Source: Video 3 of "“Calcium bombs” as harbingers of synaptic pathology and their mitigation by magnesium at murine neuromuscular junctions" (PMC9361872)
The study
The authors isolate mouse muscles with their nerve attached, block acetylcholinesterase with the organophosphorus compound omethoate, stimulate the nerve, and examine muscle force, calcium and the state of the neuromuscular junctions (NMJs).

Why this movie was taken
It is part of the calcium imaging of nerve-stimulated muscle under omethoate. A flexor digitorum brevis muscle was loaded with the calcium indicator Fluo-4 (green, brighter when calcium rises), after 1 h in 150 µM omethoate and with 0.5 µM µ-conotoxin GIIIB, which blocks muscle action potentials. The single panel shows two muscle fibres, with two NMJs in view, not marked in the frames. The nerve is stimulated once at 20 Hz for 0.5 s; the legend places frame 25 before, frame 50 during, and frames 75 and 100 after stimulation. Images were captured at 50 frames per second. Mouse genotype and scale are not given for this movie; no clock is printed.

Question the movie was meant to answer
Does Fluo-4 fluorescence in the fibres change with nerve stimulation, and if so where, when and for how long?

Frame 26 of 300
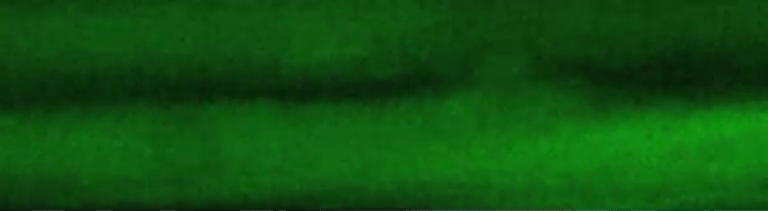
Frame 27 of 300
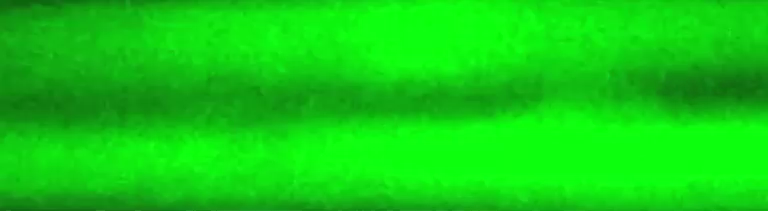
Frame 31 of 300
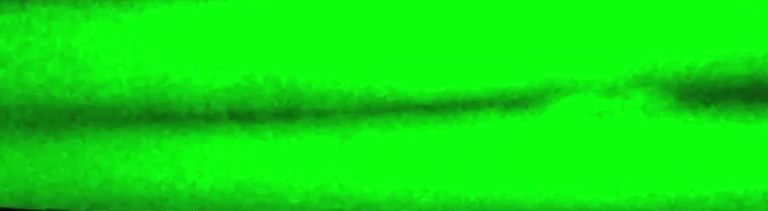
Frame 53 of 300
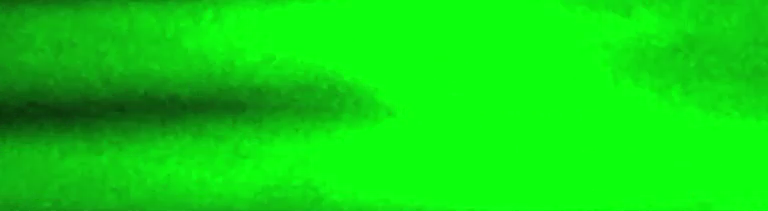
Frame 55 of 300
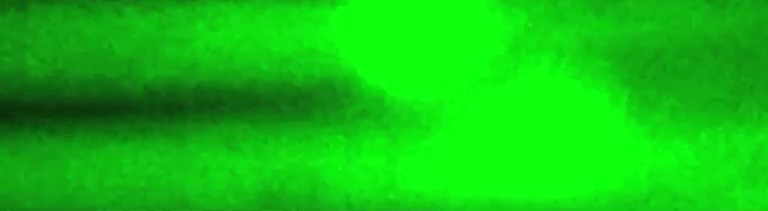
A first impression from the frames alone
Fibre-wide calcium rise and movement despite the sodium-channel block. Seen: between frames 26 and 27 (20 ms) Fluo-4 rises along the whole visible length of both fibres, and the tissue shifts. Established: calcium cannot diffuse this far in 20 ms, and µ-conotoxin GIIIB should stop muscle action potentials. Inference: either 0.5 µM left enough Nav1.4 unblocked for action potentials, or endplate potentials enlarged by esterase inhibition spread along these short fibres and reached the threshold for Cav1.1-gated release. The second route would let nerve impulses drive fibre-wide calcium without a muscle action potential. Movement and out-of-focus light from neighbouring fibres could add to the size of the rise.

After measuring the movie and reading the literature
Calcium rises beyond synapses despite sodium-channel block
In both muscle fibres of this movie, one burst of nerve stimulation raises calcium signal within 20 ms across the roughly 130 micrometres in view, not only at the synapses, although muscle action potentials were meant to be blocked; whether leftover action potentials or spread of the synaptic voltage carries it was not tested.

The cause of this signal cannot be tested here: there are no voltage records, no toxin dose series and no toxin-only movie. What can be tested is whether calcium signal rises away from the synapses, and it does, in 2 of 2 fibres during one train. Mean brightness goes from 81 to 209 in one 20-ms frame, against noise below one grey level. Three of four fibre ends are unclipped; all brighten 2.1-3.5 times, and two clearly exceed the gap between the fibres. The third, upper left, barely does, so stray light is a real part of the signal. Most movement comes after the step.

The field is only about 133 um wide. Its ends lie 65-90 um from the endplates: too far for calcium to diffuse in 20 ms, but electrically close. "Whole fibre" is not shown.

Two signals overlap. One, away from the synapse, follows the train; the other stays at the endplate and remains clipped for about half a second longer. The paper describes the second and displays the first without comment (Figs 4E,H,I and 6D-I). Videos 5-7, one further fibre, repeat the fast rise in 3 of 3 trains, though background also brightens. Video 4 shows only a small step during its train, then a late jump; Video 2 cannot test it.

Two carriers remain. Spread of the endplate potential is slightly preferred (about 45%): FDB fibres are described as isopotential for synaptic responses, toxin alone silences the muscle, and force returns with omethoate even at 2 uM toxin. Leftover action potentials are close (about 38%): this movie used 0.5 uM where Methods gives 1-2 uM, and the endplate-only result of Fig 3 used 2 uM by its video legend, though with single shocks.

Several measurements sit badly with simple passive spread. In Video 6 the far end rises more than the endplate; in Video 5 one end lags by one or two frames. In the main movie the lower-left end sags after frame 27 and no 20-Hz ripple appears, although the same test finds a ripple in Videos 5 and 7.

The idea is known. The source paper already argues that sodium channels are dispensable under esterase block, and zebrafish lacking NaV1.4 are modelled this way; isolated mouse fibres stimulated by field lose their transients in TTX. What is left is a modest correction: in these 3 fibres, calcium during the train is not confined to the endplate. Intracellular recording at a higher toxin dose would decide the route.

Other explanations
1. Residual action potentials from incomplete Nav1.4 block, about 38%.
For: 0.5 uM here against 1-2 uM in Methods; the local Fig 3 result used 2 uM by Video 2's legend; rise large from the first frame; Video 6 far end exceeds NMJ; Video 4's abrupt fibre-wide jump; TTX abolishes field-evoked calcium transients in isolated mouse fibres.
Against: text says toxin abolished responses in control saline (dose not given there) and force survives at 2 uM with omethoate. A larger EPP could still recruit unblocked channels.

2. Out-of-focus light or movement supplies most of the distal rise, about 15%.
For: widefield, clipped display; gap +80 to +97, and upper left barely exceeds it; off-fibre background rises in Videos 5-7.
Against: clear fibre excess at upper right and lower left; step precedes most movement; in Video 4 top background stays flat while the fibres step. A deeper fibre is not excluded.

3. Diffusion of calcium, or CICR carried by diffusion, from the NMJs: under 2%; 65-90 um in 20 ms is too fast (established knowledge).

4. Display switch or splice: under 1%; noise and anatomy are continuous and the step matches the stimulus bar of Fig 4H,I.

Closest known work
Nearest: PMC9361872 (source, opened): same movie, AP-independent force and calcium already claimed. Left as new: only that the response during the train is not confined to the endplate, in 3 fibres across Videos 3 and 5-7.
PMC9826304 (donepezil; passages opened): same lab and muscle; contraction persists under the toxin when AChE is inhibited; calcium described as endplate-localised; FDB called isopotential. No fibre-wide calcium in the passages read; its video not viewed.
PMC12021243 (zebrafish without NaV1.4; passages opened): EPPs simulated to activate DHPRs along the whole short fibre; ACh raises calcium in TTX. Same mechanism as preferred here, but zebrafish with disseminated synapses; the model shows noticeable attenuation at 500-1,000 um.
PMC12604801 (zebrafish and mouse fibres; passages opened): TTX abolishes field-evoked calcium transients in isolated mouse fibres. No nerve, no AChE block.
PMC2175761 (Hong & Chang 1993): tried, unavailable; title only.

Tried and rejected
Splice or repeated frames: none. Movement as sole cause: most follows the step. Glow only: fibre excess clear at 2 of 3 measurable ends, weak at the third. Using 20-Hz ripple to look for stimulus-by-stimulus responses: the same measurement finds a ripple at 0.21 cycles/frame in Videos 5 and 7 (20 Hz if those are 100 fps, inferred) but not at the expected 0.4 in the main movie; clipping and motion prevent a conclusion. Spatial decay: not measurable, NMJs clipped. dF/F0 against control Fig 4B,C: not comparable, display offset and clipping unknown.

